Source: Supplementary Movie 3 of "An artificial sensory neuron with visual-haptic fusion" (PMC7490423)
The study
The authors build a device in which a photodetector and a pressure sensor feed, through a hydrogel ionic cable, into one synaptic transistor. Its output current is converted linearly to a voltage (0 to 1.0 V) and sent to cultured muscle cells.

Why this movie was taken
It is one of three in which the interval between the light stimulus (about 4.8 mW/cm2, 250 ms) and the pressure stimulus (about 2 kPa, 350 ms) is varied: -1000, -100 or 0 ms. The opening card here reads "ΔT = 0 ms, Synchronous" and draws the haptic and visual stimuli on two time axes. The greyscale view shows C2C12 mouse myoblasts differentiated for 5 days into myotubes on polypyrrole-coated interdigital gold electrodes; no fluorescent marker is mentioned for this movie, and the imaging is probably phase contrast. Labels mark the ground side ("GND", left) and positive side ("+", right). The meaning of the white cross at the centre is not stated. Frame interval, playback speed and scale are not given.

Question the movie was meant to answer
Do the myotubes move when the device receives light and pressure with this interval, and if so, where, in what direction and how much?

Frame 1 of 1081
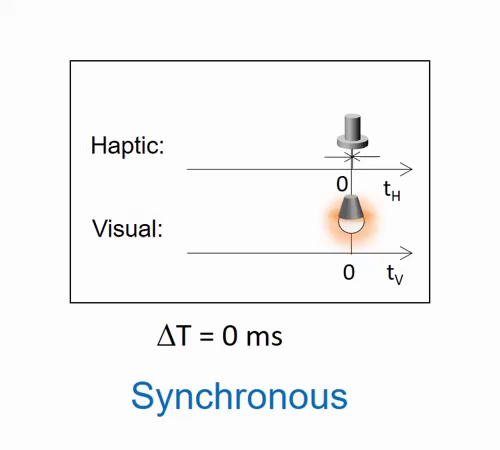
The responding tissue here is a culture of C2C12 myotubes, multinucleated muscle fibres formed when mouse myoblasts stop dividing and fuse, here after 5 days of differentiation. In skeletal muscle generally, depolarisation opens sodium channels and activates Cav1.1 voltage sensors, RyR1 then releases calcium from the sarcoplasmic reticulum, and calcium binding to troponin lets myosin pull on actin. These cells have no motor nerve supplying them. The artificial neuron takes its place: light and pressure signals merge in the synaptic transistor, and its output reaches the cells through polypyrrole-coated gold electrodes, whose coating probably eases charge transfer into the medium. An applied field would be expected to depolarise the membrane facing the ground electrode most.

The experiment asks whether coincident inputs make the myotubes move. Overlapping inputs should sum to a larger voltage than separated ones, so this is probably the condition most likely to recruit contraction, although myotubes of this age often vary in sarcomere maturity and excitability.

No cells are visible yet. The card only sets the condition, with pressure and light aligned at time zero (ΔT = 0 ms), so the myotubes' resting shape, spontaneous twitching and response all remain unknown.

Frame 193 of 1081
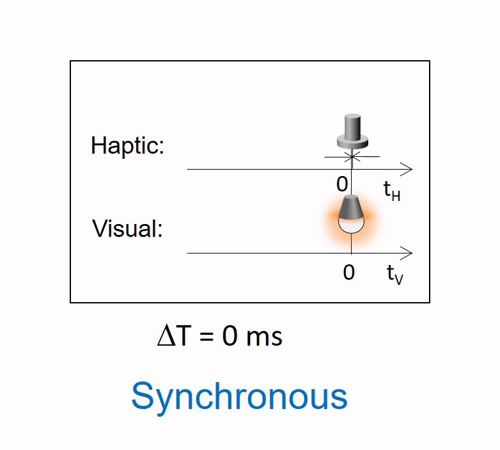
The myotubes are still out of view, so this interval says nothing about whether they are resting, twitching spontaneously or responding. The stimulus card stays unchanged, and its time on screen should not be read as a latency of the muscle.

What the card does fix is the expected drive. If "synchronous" means the two stimuli start together, the 250 ms of light falls entirely within the 350 ms of pressure, so the transistor would integrate both at once. In skeletal muscle generally, an action potential lasts only milliseconds and a single twitch tens to hundreds of milliseconds, so a drive this slow could probably hold the membrane depolarised rather than trigger one brief spike. Whether these myotubes would then shorten once, repeatedly or not at all has to be judged against their resting motion once they appear.

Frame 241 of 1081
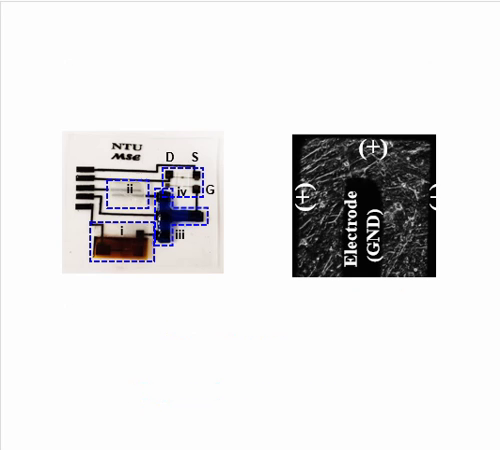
The myotubes come into view for the first time, as a dense sheet of thin, elongated cells around the ground electrode. On one flank and beyond the electrode tip many run roughly parallel and oblique to the electrode's long axis. C2C12 myoblasts generally align with their neighbours before fusing, which probably explains this order. On the other flank they are more tangled, with rounder cells among them that may be unfused myoblasts or dying cells. Cells lying over the opaque electrode would be hidden.

The ground electrode is a finger with positive sides on three flanks, so the field should cross the gap on each side and probably concentrate at the tip. In muscle fibres generally, a field along the long axis polarises the ends more than one across it, so differently oriented myotubes may not be recruited equally.

This single overview, shown beside the device, cannot reveal twitching or a response.

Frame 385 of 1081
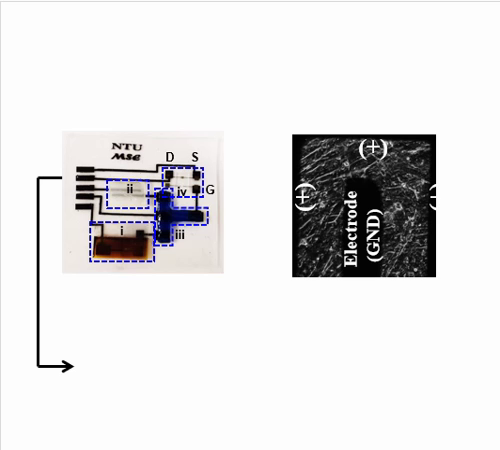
The myotubes show no change over this interval. They hold the same alignment around the ground electrode, and since this view is probably a still picture, that is no evidence that they are quiescent.

The arrow now drawn out of the device, apparently from the transistor's drain side, traces the command that will reach the muscle. These cells receive neither the light nor the pressure, only a voltage scaled from the transistor's output current. A motor nerve works differently: it fires all-or-none spikes and releases acetylcholine at a junction. Here the summed input sets the size of the voltage, so a larger sum could bring more myotubes to threshold. The cap of 1.0 V probably also limits water electrolysis, and with it pH damage to cells near the electrodes. The arrow stops short of the culture, so no stimulation is shown yet.

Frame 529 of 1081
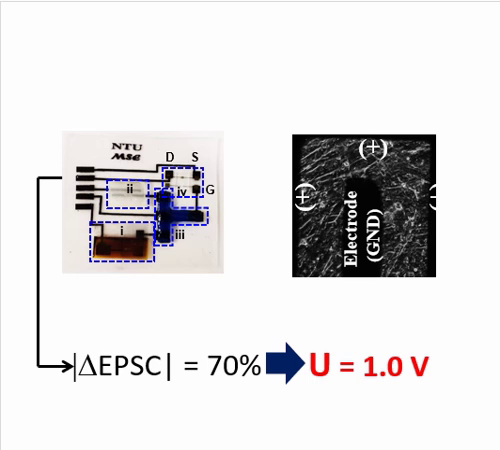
The drive to the myotubes is now set at the top of its range: the card reports a 70% change in the transistor's current (|ΔEPSC|), converted to 1.0 V. This fits the earlier expectation that coincident inputs sum strongly, although the weaker sum expected with separated inputs is not shown here. "EPSC" is an analogy: in neurons it is current through receptor channels, whereas here it is transistor current.

The myotubes feel only the field this voltage creates in the medium. Part of the 1.0 V is probably lost charging the electrode surface, and the gap width is not given, so the depolarisation cannot be estimated. If the cells fail to move later, immature excitation-contraction coupling or a weak local field would be likelier causes than a small command.

The still picture of the culture is unchanged and shows no response; these labels appear in sequence as explanation, not as stimulus timing.

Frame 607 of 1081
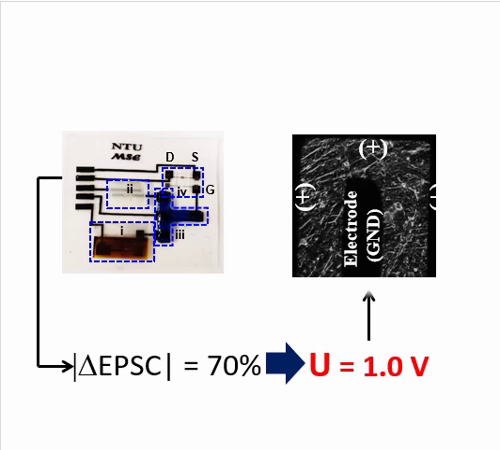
The myotubes remain unchanged in the still picture, with the same cells in the same positions beside the ground electrode. The new arrow only completes the explanatory pathway, carrying the 1.0 V command to the culture, and it does not mark when the cells were stimulated.

The arrow does show that the command reaches the cells as a field shared by the whole sheet. A motor axon would instead select its own set of fibres. Each myotube would therefore respond according to its own threshold, orientation and distance from the electrodes. Skeletal fibres largely lose their gap junctions as they mature, so excitation probably would not spread far from one myotube to the next. Force can still spread, because neighbours share adhesions and matrix. When live footage appears, a moving cell could be contracting itself or being pulled passively. Shortening along a myotube's own axis would favour contraction, while sideways shift without shortening would favour pulling.

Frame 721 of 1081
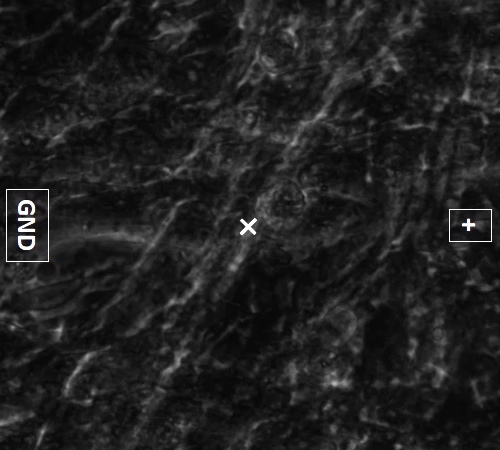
The myotubes now fill the view at higher magnification, in the gap between the ground and positive sides, and this first view of them can serve only as a baseline. A single frame cannot show whether they are resting or contracting, or whether the 1.0 V has already been applied.

Many run obliquely to the line joining the two sides, while a few near the ground side lie almost along it. The field probably polarises these aligned cells' ends most, and the oblique ones less. If the oblique cells contract, they should still shorten along their own axes, so motion need not point toward either electrode.

The sheet is crowded and overlapping, so one shortening myotube would probably drag its neighbours. Beside the central cross sits a large rounded body, perhaps a rounded-up myotube or a dying cell, which could be moved passively. No striations are resolved, so sarcomere maturity remains unknown.

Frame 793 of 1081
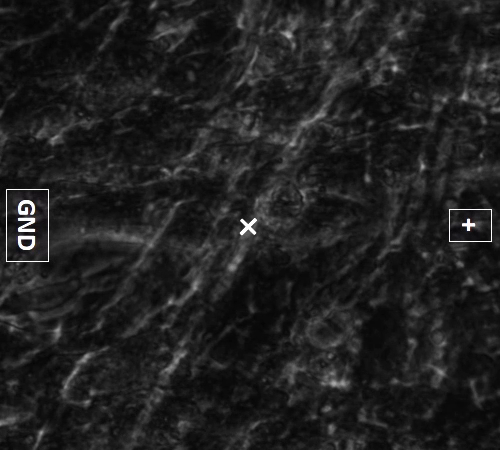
The whole myotube sheet now slides as one toward the ground side, by about 0.3% of the width of the view and with rising speed. The curved myotube near ground, the long oblique ones and the large body beside the cross all travel together, so the movement is not confined to one cell. Contracting myotubes outside the view could drag a sheet joined by shared adhesions. A local contraction should also draw its neighbours closer, yet spacing across the gap changes by less than 0.1%, so a shift of the dish or stage is at least as likely. The slide builds smoothly, with no twitch.

On the positive side, a rounded cell seems to move toward ground by about a third of its width, but an open arc there fades while an overlapping ring sharpens beside it, and both are visible together midway. Two overlapping cells, or two levels of one cell passing through focus, explain this better than a cell being pulled or crawling. With stimulus onset unmarked and the playback speed unknown, the slide cannot yet be attributed to the 1.0 V.

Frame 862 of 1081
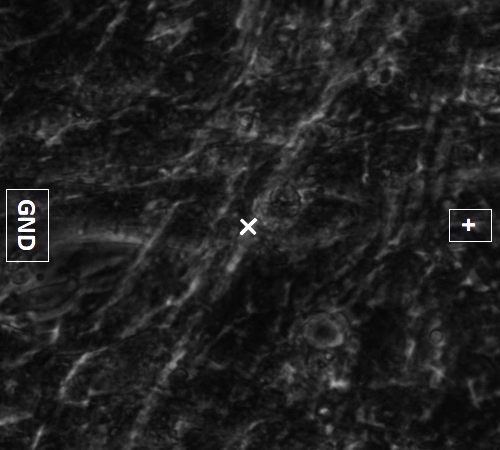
The sheet slides further toward ground, by about 0.4% of the view's width, and passes its fastest stretch without twitching or relaxing. The curved myotube near ground, the long oblique ones and the body beside the cross again move together and keep nearly the same course and length, so no myotube clearly shortens.

Movement through depth accompanies the slide. The rounded cell on the positive side shifts sideways less than the sheet while its rim sharpens into a closed ring around a dark core. Small round bodies near both electrode sides also sharpen, while some bright details further along the gap fade. Such scattered cells are unlikely to round up together, so a change in their height relative to the focal plane is the better explanation.

Contracting myotubes could raise or tilt the sheet by shortening and thickening while pulling it sideways. A stage that drifts in both position and focus would look similar. A sustained contraction therefore remains possible but unproven, and its link to the 1.0 V is still unmarked.

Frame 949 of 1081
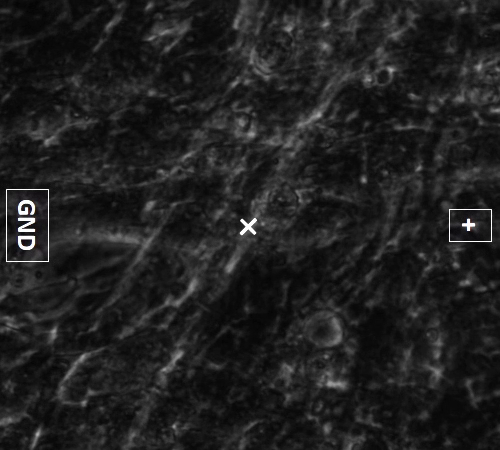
The sheet still slides toward ground, by another 0.4% of the view's width, but it is now slowing, and it does not relax. The curved myotube near ground and the long oblique ones are carried along with their course and length kept, so the slowing shows no sign of shortened myotubes lengthening again.

Changes through depth continue. The rounded cell on the positive side lags behind the sheet, while its rim brightens on the side facing the positive electrode. Far up the gap, a large round body with concentric rings comes into view while bright strands nearer the positive side fade. A small round body there slips toward ground by about a third of its width, roughly twice as far as the sheet, so it may be loosely attached or pulled locally.

Thick and thin cells respond differently to focus drift, so this unevenness does not prove that the sheet is lifted by contraction. In synaptic transistors generally, the current decays after the stimuli, so a contraction following it should eventually relax. A slowing slide without reversal fits either a brief event played slowly or a settling drift unrelated to the voltage.

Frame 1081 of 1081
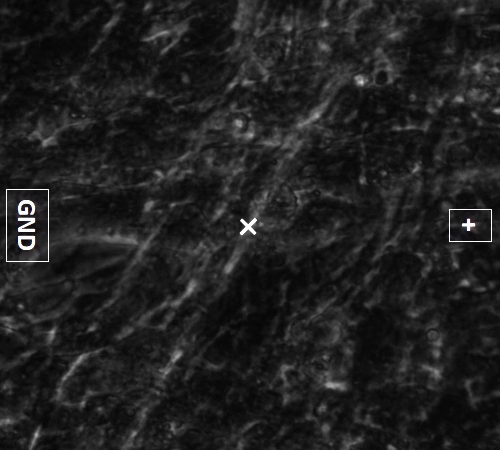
The sheet slows to about a quarter of its fastest rate and ends displaced, without relaxing. The last slide, about 0.3% of the view's width, still carries the curved myotube, the long oblique ones and the body beside the cross toward ground. Landmarks near ground move about twice as far as those near the positive side, so the sheet widens very slightly along the gap, by about 0.2%. Shortening of the tissue between the electrodes would narrow it, so these frames do not show contraction within the view, although myotubes outside it could be pulling.

Depth changes continue. The ringed body far up the gap fades first, then the rounded cell on the positive side dims to a faint crescent, while fine oblique strands near it become clearer. Two separated bodies fading as other structures sharpen fits a changing height relative to focus better than detachment.

The small bright body far up the gap slips toward ground by about half its width, several times the sheet's slide, while brightening. It may be loosely attached and pulled, or only seem to move as it comes into focus. Without relaxation or a marked stimulus, contraction driven by the 1.0 V cannot be separated from drift.

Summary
Cultured C2C12 myotubes, which have no motor nerve, receive a voltage from the artificial neuron. Light and pressure are merged in a synaptic transistor, whose output is applied as a field across the gap between electrodes. In skeletal muscle generally, sufficient depolarisation releases stored calcium and lets myosin pull on actin. Times are frame numbers only. Frames 1–193 set the synchronous condition, and frames 241–607 show a still overview while the card reports a 70% current change converted to 1.0 V. From 721 the magnified sheet slides as one toward ground, fastest around 789–837, then slows to about a quarter of that rate by 1081. Round cells meanwhile pass in and out of focus, so height relative to focus changes too. The apparent jump of a rounded cell at 721–793 is better explained by overlapping outlines exchanging focus. No twitch, relaxation or clear shortening is visible.

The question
The movie answers partly. The myotubes move: the whole view shifts toward ground by about 1.3% of its width, roughly a sixth of the rounded cell's width. Without a scale, I cannot give micrometres. The companion movies show what is recognisably the same culture region. At -100 ms (41%, 0.6 V) it shifts toward ground by about 0.9%. At -1000 ms (4%, 0.2 V) it shifts less than 0.1%, first the other way, with almost no net displacement. The supplement calls the movement contraction, and the ranking by voltage supports a response. However, each condition is one recording, stimulus onset is unmarked and no fixed reference is visible, so stage movement and focus drift remain possible.

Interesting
First, the slide is larger at higher voltage across the three movies. Graded recruitment of myotubes could produce this, but three single recordings could rank this way by chance. Repeats in random order, with no-voltage runs and fixed beads, would test it.

Second, the sheet moves without shortening along the gap; it widens by about 0.4%. Myotubes outside the view may pull it, or the stage may drift. In C2C12 myotubes driven by 50 V pulses from day 5, contractions follow the pulses rhythmically (PMC3534077), unlike this smooth slide, though 1.0 V across an unknown gap is not directly comparable. Calcium imaging with displacement tracking, with and without a myosin inhibitor such as blebbistatin, would help.

Third, the slide points toward ground, the cathode. In isolated adult fibres that cannot conduct spikes, field pulses trigger only local calcium release, under the depolarising cathode (PMC4743112), so cathode-side recruitment is possible here but speculative. Reversing polarity should reverse the slide if the field directs it.

